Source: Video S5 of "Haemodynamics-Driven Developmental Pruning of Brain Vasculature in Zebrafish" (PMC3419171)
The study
The authors repeatedly image the midbrain vessels of the same living zebrafish larvae, embedded in agarose without anaesthetic, at about 28 °C. They follow the shape, blood flow and later fate of individual vessel segments.

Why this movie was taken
It records blood flow in two neighbouring segments before their fates diverge. The larva is 2 days post-fertilization, Tg(kdrl:eGFP,PU.1:gal4-uas-GFP), untreated as far as stated. GFP labels both the vessel endothelial cells (kdrl) and some circulating blood cells (PU.1), so both appear green; moving signals inside vessels are blood cells. Single confocal view. The segment in the top region will later be lost (pruned); the one in the left region will not. The caption mentions a yellow arrowhead marking one blood cell. Stated interval 110 ms, total 23.1 s (about 210 frames); this file has 126 frames, so real time per frame is uncertain. No clock printed; scale not given for the movie. Contrast and brightness were adjusted.

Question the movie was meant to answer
How do blood cells move in each of the two segments, and does the movement differ between them?

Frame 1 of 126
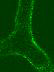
This is a three-way junction in the midbrain vasculature of a 2-day-old zebrafish, where the segment that will later be pruned meets the neighbouring segment that will persist and a third limb. Each vessel is a tube of thin endothelial cells, labelled by kdrl:eGFP, around a plasma-filled lumen. The heartbeat pushes blood through, and pressure differences between the junctions set the direction and speed in each branch. In a looped network, a segment linking two points of similar pressure can carry weak or reversible flow. From other work, endothelial cells sense the resulting wall shear stress and can change shape or migrate in response. The movie uses the PU.1-driven GFP blood cells as natural flow tracers; most red cells are probably unlabelled, so an empty-looking lumen need not mean no flow.

At this moment all three limbs appear open and joined: paired endothelial walls flank a dim lumen that continues through the junction. The doomed segment is still a wide tube, with no collapse visible in this plane, so any difference between the branches may lie in flow before structure. No labelled blood cell stands out clearly in the lumen; the bright beads follow the walls and are probably endothelium. Flow cannot be judged from one frame.

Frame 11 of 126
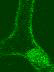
A labelled blood cell has entered the third limb, giving the first visible tracer of flow at this junction. The limb's lumen still looked empty two frames earlier, so the cell arrived within two frames, as expected for a cell carried by plasma rather than crawling along the wall. It probably came up the third limb toward the branch point, since neither of the other two limbs held a labelled cell beforehand. Arrival from out of the plane, or a brief passage between the sampled moments, can't be ruled out.

The cell spans nearly the whole lumen from wall to wall. PU.1 drives myeloid development, so this is probably a myeloid cell. A cell this wide should move roughly with the bulk flow and may raise the limb's resistance briefly. Its route at the junction will show which branch draws flow at that moment. The doomed segment stays open, its walls unchanged.

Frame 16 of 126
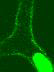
Flow at this moment runs from the third limb into the segment that will persist. The first labelled cell left the third limb and, one frame later, a labelled cell lay inside the left segment, then was gone from view by the next frame. Assuming this is one cell, it supports the earlier guess that blood arrives through the third limb, and its speed fits bulk flow. Its tapered rear points back toward the junction, perhaps because the cell was squeezed and stretched at the turn, although movement during the scan can also draw out its shape.

After a few frames without a labelled cell, a second, much brighter one has entered the third limb, fitting snugly between the walls and elongated along the vessel. It probably carries more GFP or lies better in focus. The doomed segment has received no labelled cell yet and remains open. One passage suggests the left segment offered the stronger pull then, but cannot show that the doomed segment lacks flow.

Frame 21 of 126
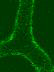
Blood keeps entering the junction through the third limb, and the left segment again receives a labelled cell. The bright cell moved from the third limb into the middle of the junction in one frame, blunt end forward and narrow end trailing in the limb, which confirms the inflow direction. It was gone by the next frame, so its exit branch is unseen. Another cell then appeared at the far end of the third limb, and one frame later a labelled cell was bending into the left segment.

The simplest reading is one cell crossing the junction with bulk flow. However, its narrow end points up into the mouth of the doomed segment, and a thin strand runs from it along that segment's wall for about another lumen's width before hooking across the lumen. So the cell may have dipped into that segment before turning, or come back out of it, possibly as the earlier cell returning. The strand lasts one frame and could be trailing membrane or a compression trace, so brief flow in and out there is possible but unproven at this sampling. All three lumens are now clear of labelled cells, and the doomed segment is still open.

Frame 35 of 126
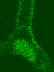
The third limb still delivers labelled cells at intervals, but several are dim, probably because they carry little GFP or pass outside the focal plane. A faint signal filled the junction early in this interval and one frame later lay across the left segment and the mouth of the doomed one, much as the bright cell had at frame 20. Another filled the third limb at frame 29 and was followed one frame later by weak signal at the far end of the left segment, and a third lay in the junction at frame 31. These fit cells on the usual route, and the first hints that the doomed segment's mouth can take some of the stream, but none is bright enough to follow with certainty.

The brighter cell now visible lies along the inner bend between the third limb and the persisting segment, with its broader end toward that segment. This fits another passage from the third limb into the left segment, but its exit is not yet visible.

A faint curved edge crosses the mouth of the doomed segment just as the endothelial walls begin to fade. The focal plane is probably slipping toward another depth of the tube, where the wall of the fork comes into view, so the edge is no evidence of closure.

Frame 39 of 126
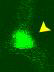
The junction now holds a very bright labelled cell, the one the authors mark with the arrowhead, and its next move will test whether blood can enter the doomed segment. The previous cell cleared the junction within one frame, as expected for bulk flow, but its exit into the persisting segment was not seen. No distinct labelled cell then appeared until this one arrived within a single frame, although the view was losing focus and a dim cell could have been missed. The third limb is its likely source, given the earlier passages, but its route was not captured.

This cell sits higher than the last, filling the branch point with its rounded upper side at the mouth of the doomed segment. That places it where the two streams divide, but position alone does not give direction. Its straight lower edge may come from movement during the scan, so its shape is a poor guide.

The endothelial walls have faded in all three limbs together, while the band across the doomed segment's mouth stayed visible for a few frames. Tissue moving through the focal plane, or focus drift, would do this. A closing vessel would change one limb, so this is not narrowing.

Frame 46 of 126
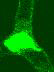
The doomed segment does carry blood, but its flow here is reversible. The authors' marked cell moved from the junction up into that segment within one frame, its front advancing nearly two lumen widths. It crept only slightly farther in the next frame, and one frame later its front had left view at the far end. Then its front was back in view while its lower end bent into the persisting segment, and by frame 44 it was gone, presumably that way. Its labelled body was then more than three lumen widths long, so it was stretched, smeared during the scan, or joined by a second cell. This strengthens the suspicion from frame 20 that cells can dip into this segment and leave it again.

The entry, slowing and return suggest that the pressure difference along this segment is small and changes sign, perhaps with the heartbeat. A blockage farther along could also turn a cell back, but the visible lumen is still open, and its walls have regained their sharpness at the same spacing.

Another bright cell, first glimpsed at the far end of the third limb, now spans the junction with its blunt end toward the persisting segment and a tail trailing into the limb. Directly above it a dim, grainy signal fills the mouth of the doomed segment, perhaps a second cell entering there.

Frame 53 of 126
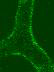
The doomed segment takes a second labelled cell, and this one goes all the way up. The dim signal at its mouth rose by about one lumen width in a frame, and separated from the bright cell below. It climbed again until only its rear was in view at the far end, stayed almost still there for about three frames, and had left view by frame 53. Its grain changed from frame to frame, so it is not simply a frozen compression ghost. A weakly labelled or out-of-focus cell drifting slowly and then stalling fits best, which means flow here can also run through, weakly and unevenly.

The climb began while the bright cell lay across the fork and the mouth of the persisting segment. That large cell may have briefly raised resistance there and pushed more blood up the doomed branch. It then moved mostly into the left segment, its rear pointing up along the doomed segment's wall, and was gone a frame later.

Meanwhile the third limb supplied two more cells. One filled the limb at frame 50; at frame 51 a tip lay in the left segment while a cell still filled the limb, and at frame 52 that cell lay in the left segment, soon cleared. The contrast is clear: fast transit to the persisting segment, slow transit up the doomed one, which remains open.

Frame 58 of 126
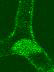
The junction receives another labelled cell after a short stretch with none. The lumens stayed free of distinct labelled cells until this one appeared at the branch point within a single frame, again fast enough for transport by bulk flow. Its path was not captured. The third limb is the likely source given earlier passages, but a return from either other branch can't be excluded.

The cell is about twice as long as it is deep and lies along the route from the third limb to the persisting segment, one end already at that segment's mouth. Its domed upper side faces the doomed segment without entering it. That favours another direct passage, but the marked cell also lay in this fork just before going up, so either exit remains possible. A large cell, two touching cells, or smearing during the scan could explain its size.

The doomed segment held no distinct labelled cell and kept its width, so its slow, reversible flow was not tested again here.

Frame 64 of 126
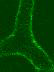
The persisting segment takes another cell from the third limb, while the cell already at the branch point lingers and then leaves unseen. That cell, or a second one replacing it, was still in the junction one frame later. It was much brighter and lay slightly nearer the third limb, with its blunt end toward the persisting segment and its taper trailing into the limb. If it is one cell, it stalled or slipped back briefly before being swept away, which fits a low point in pulsatile flow. Its brightening could mean that it moved into focus, but two successive cells would look much the same.

After two frames with no labelled cell, a bright one filled the third limb near the junction, lay in the persisting segment one frame later, and was then gone. This fast, direct passage adds to the evidence for steady net flow along that route. No distinct labelled cell went up the doomed segment, which remains open; its flow was not tested again.

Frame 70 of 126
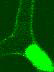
Blood is again pushing into the junction through the third limb, and this time the approach itself was caught. After several frames without a distinct labelled cell, a very bright one showed its rounded front at the far end of that limb. One frame later it had advanced by roughly its visible length to the edge of the branch point, with its body still filling the limb. This is direct support for inflow from the third limb, which earlier notes mostly inferred from where cells appeared next.

The cell, or two in close file that signal saturation would merge, spans the lumen from wall to wall. It should therefore move almost as a plug with the blood and may briefly raise resistance in the limb. Its blunt front has not yet turned into either branch, so it does not show which one is drawing more flow. The doomed segment remains open and held no distinct labelled cell, leaving its reversible flow untested here.

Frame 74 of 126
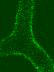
Blood keeps flowing through the third limb into the junction, delivering two labelled cells in quick succession. The cell that filled that limb advanced into the branch point within one frame, its leading side reaching toward the persisting segment and its upper corner at the mouth of the doomed one. It had left by the next frame, when a second cell showed at the far end of the third limb. That cell, or another close behind, reached the junction one frame later and was then gone too. The persisting segment is the likely exit, given the earlier direct passages, but neither departure was captured.

Both cells have straight lower edges that cut across the lumen, probably because they moved while the image was being scanned, so the tapered tails I used earlier to infer direction are weak evidence.

The doomed segment stayed open and showed no distinct labelled cell. Its faint grain is too variable to count as flow, so a brief visit between frames remains possible.

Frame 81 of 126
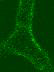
The persisting segment again carries blood away from the junction, and this time arrival, passage and departure were all caught in successive frames. After several frames without a distinct labelled cell, a very bright front showed at the far end of the third limb at frame 78. One frame later a labelled body stretched from the branch point well into the left segment. By the next frame only its rounded rear remained there, having withdrawn from the junction by more than a lumen's width, and then it was gone. This is the fullest view so far of the usual route, and it supports the exit that several earlier notes could only infer. The simplest reading is one cell, although a close follower would look similar.

The labelled body nearly fills the lumen and is much longer than wide. It may be one cell squeezed lengthwise, two in close file, or a shape stretched by motion during the scan.

No distinct labelled cell entered the doomed segment, which stays open. The walls are just starting to blur, so the faint grain at its mouth is no evidence of flow or closure.

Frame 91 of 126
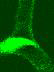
The third limb again feeds the persisting segment, with entry and passage caught one frame apart. A bright front showed at the far end of the third limb at frame 90. One frame later a broad labelled body filled the left segment from wall to wall, its long, thin end arching back across the junction to the outer wall of the third limb. This fits one fast passage, the trailing part following the outer side of the bend. The cell could be stretched by faster flow at the turn, but two cells in file or motion during the scan would look similar.

The thin end passes below the mouth of the doomed segment without bending upward, so the stream there was not visibly drawing the cell in.

Before this, the endothelial walls of all three limbs faded together for several frames and then returned at nearly the same width, as they did around the marked cell's excursion. The curved band across the doomed segment's mouth also came and went with the fading. Tissue shifting through the focal plane, or focus drift, explains this better than constriction. No labelled cell was seen in the doomed segment, though a dim one could have been missed, and its reversible flow was not tested again.

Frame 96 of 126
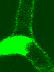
Blood runs from the third limb into the persisting segment again, this time with both ends of the passage caught. The previous cell left within one frame, and after three frames without a distinct labelled cell, a blunt front appeared at the far end of the third limb. One frame later a labelled body filled the mouth of the left segment, its rear still in the junction. If this is one cell, it went much farther in one frame than the cell at frame 70, which from a similar start reached only the edge of the branch point. That fits pulsatile flow, though uneven frame spacing could contribute.

Its rear is hollowed, with points trailing along both walls. Faster flow in mid-lumen could pull a deformable cell into this shape, but scan motion or several merged cells could also produce it.

The body bulges slightly toward the doomed segment without entering. That segment stays open, with no distinct labelled cell inside.

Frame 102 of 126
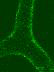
The persisting segment keeps carrying away blood delivered by the third limb, and the cells move at an uneven pace. The cell in the left segment's mouth withdrew until only its rear tip remained one frame later, then was gone, completing the passage noted at frame 96. After one clear frame, a labelled cell filled the third limb with its blunt front toward the junction. By the next frame a labelled tip lay far along the left segment while a cell still occupied the third limb, slightly farther back. Most simply, the first cell crossed and a second followed, but the first may instead have slipped back, with the tip belonging to another cell.

The cell in the limb then advanced less than a lumen's width into the junction, before vanishing within one frame by an unseen exit. Slow and fast steps so close together fit pulsatile flow, though uneven frame spacing could contribute. No distinct labelled cell entered the doomed segment, which remains open.

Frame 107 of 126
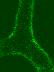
The third limb delivers another labelled cell, but this one does not show which branch drew the blood. After three frames with no distinct labelled cell, a very bright one filled the limb from wall to wall just short of the branch point, and one frame later all three lumens were clear.

If it went on into the persisting segment, as most traceable cells have, it crossed the whole junction in one step, much farther than the cells that crept forward at frames 70 and 102. That would fit a fast phase of pulsatile flow, or a longer gap between frames. Slipping back down the limb would be a shorter way out of view, so I don't count this as a completed passage. Escape through the doomed segment seems less likely, because the two cells that went far up it took several frames, one turning back and the other stalling before it left.

The doomed segment remains open at about the same width, with no distinct labelled cell, so its slow, reversible flow is again untested.

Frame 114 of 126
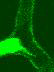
The persisting segment draws another labelled cell from the third limb, again with both ends of the passage caught. After several frames without a bright labelled cell, a very bright, rounded front showed at the far end of the third limb. One frame later, a labelled body filled the left segment with its blunt rear at the branch point. If this is one cell, it crossed the junction in a single fast step, much as at frame 96, so net flow along this route still looks strong.

A thin tail trails from its rear along the inner bend toward the third limb. Slower flow beside the wall, or brief contact with the endothelium, could hold back part of a deformable cell, though scan motion remains possible.

Earlier, a dim cell filled the third limb for one frame, and in the next a similar weak signal lay in the left segment, most at its far end. It probably took the same route in one step, so dim cells and bright ones appear to follow the same main stream. The doomed segment stays open, with no distinct labelled cell.

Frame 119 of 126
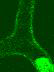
The third limb goes on feeding the junction, while the persisting segment clears the cell noted at frame 114 within one frame, completing that passage. After three frames with no distinct labelled cell, a dimmer, grainy one appeared where the third limb opens into the branch point, its narrow end toward the persisting segment. One frame later it was gone and a much brighter cell filled the far end of the limb, its rounded front facing the junction.

Most simply, the dim cell was swept on and a second followed close behind. The faint grain then filling the left segment's lumen is too weak to prove that exit. A single cell slipping back down the limb during a low point in pulsatile flow is also possible, and the change in brightness doesn't exclude it, because a cell moving into focus would brighten too.

The doomed segment received no distinct labelled cell and stays open at about the same width, so its reversible flow remains untested here.

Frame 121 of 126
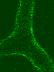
The third limb pushes its bright cell into the junction, so inflow is forward again after the possible backward slip at frame 119. If this is the same cell, its front advanced about two lumen widths in one frame, too fast for crawling and consistent with bulk flow. This does not settle whether that slip happened, since a stalled cell and a following cell would both now be carried forward.

The cell's broad end lies at the mouth of the persisting segment and its taper points toward the third limb, as expected for the usual route. Its domed upper side only reaches the mouth of the doomed segment, probably because a cell this large fills the fork. One frame later all three lumens are clear. Exit through the persisting segment is likely but was not seen; leaving through the doomed segment would need a longer path within view.

The doomed segment remains open at the same width, its reversible flow again untested.

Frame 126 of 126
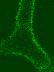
The junction ends the movie with all three limbs open and no distinct labelled cell in any of them, a gap expected when labelled cells are sparse. It does not show that flow stopped, since unlabelled red cells and plasma leave no trace here. The grain at the doomed segment's mouth flickers from frame to frame and indicates neither a cell nor closure.

Across the movie, the two segments differ in use rather than in visible structure. The persisting segment repeatedly took cells from the third limb, often within one frame. The doomed segment took only two that went far: the bright marked cell, which slowed and came back, and soon afterwards a dim one, which climbed, stalled and left at the far end. So flow there can run either way, but slowly, and how often is unknown. In other vessel networks, endothelial cells migrate out of segments with low or oscillating flow toward better-perfused neighbours, so the poorly used branch regresses [PMC4401640]. A similar response could later remove this segment, but the movie shows no endothelial rearrangement.

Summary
Blood enters this midbrain junction mainly through the third limb, and the pressures at the far ends of the other two segments decide how it divides. Times are frame numbers: 126 frames covering the stated 23.1 s would give about 0.18 s each, against the stated 0.11 s, so real times are uncertain.

Sparse PU.1-labelled cells, probably myeloid, traced the flow. Bright cells lay in the third limb in one frame and in the persisting segment in the next at 11–12, 19–20, 51–52, 62–63, 78–79, 90–91, 95–96 and 113–114; other exits went unseen. Their uneven pace (69–71, 99–101) suggests pulsatile flow.

Two cells went far into the doomed segment. The authors' marked cell was at the fork at frame 39, rose until its front left view at 42, came back at 43 and was gone by 44, probably through the persisting segment. A dim cell entered at about 46, climbed, stalled near the far end at 49–51 and left view there by 53.

All three limbs stayed open, and the kdrl-labelled walls kept the same spacing from start to end. The walls faded twice in all limbs together (about 35–45 and 81–91) and recovered, as expected if the focal plane shifted. The segments therefore differed in flow without visible collapse.

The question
The movement differs, and the movie answers this partly. In the persisting segment, labelled cells move fast and mostly one way, away from the junction. Frames 78–81 show this best, with arrival, passage and departure in successive frames.

In the doomed segment, cells are few, slow and not tied to one direction. The marked cell moved in and back out (39–43), so flow there can reverse; the dim cell took about seven frames to go up and out, with a stall. The difference in traffic and pace is clear, but reversal rests on one cell. Its frequency, the flow of unlabelled blood and absolute speeds cannot be measured here. The movie also cannot show that flow caused the later pruning.

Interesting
1. The marked cell's excursion lasted four to five frames, about 0.4–0.9 s, or one to two heartbeats at the 137 beats per minute reported at 48 hours [PMC13262856]. Reversal may therefore follow the pulse, but both visits to the doomed segment fell within frames 39–52, during and just after the first focus shift. If that shift was a body movement in this unanaesthetized larva, it may have changed the pressures briefly; the second shift showed no such visit. Confidence is low. Imaging the heart and junction together, at a known frame rate, would test this.

2. The doomed segment received few labelled cells although its lumen looked about as wide as its neighbour's. It may carry mostly plasma, because in model networks the faster branch of a fork usually takes a disproportionate share of red cells [PMC6941945]. That would further lower wall shear. Confidence is moderate for the uneven traffic and low for plasma-rich flow. Labelling red cells (gata1:dsRed) and plasma (fluorescent dextran) would separate the two.

3. Some wall-to-wall cells seemed to pause or creep at the fork (46–48, 58–59 and 99–101). The dim cell climbed the doomed segment while one of them lay across the fork (46–48) and stalled once it had cleared (49–51). Large cells may briefly plug one branch and push flow into another. Confidence is low, since this is one coincidence, no such plug was seen while the marked cell rose, and the pauses at 58–59 and 99–101 sent no visible cell up. Faster imaging, and comparing red-cell flow with and without myeloid cells (PU.1 knockdown), would test it.

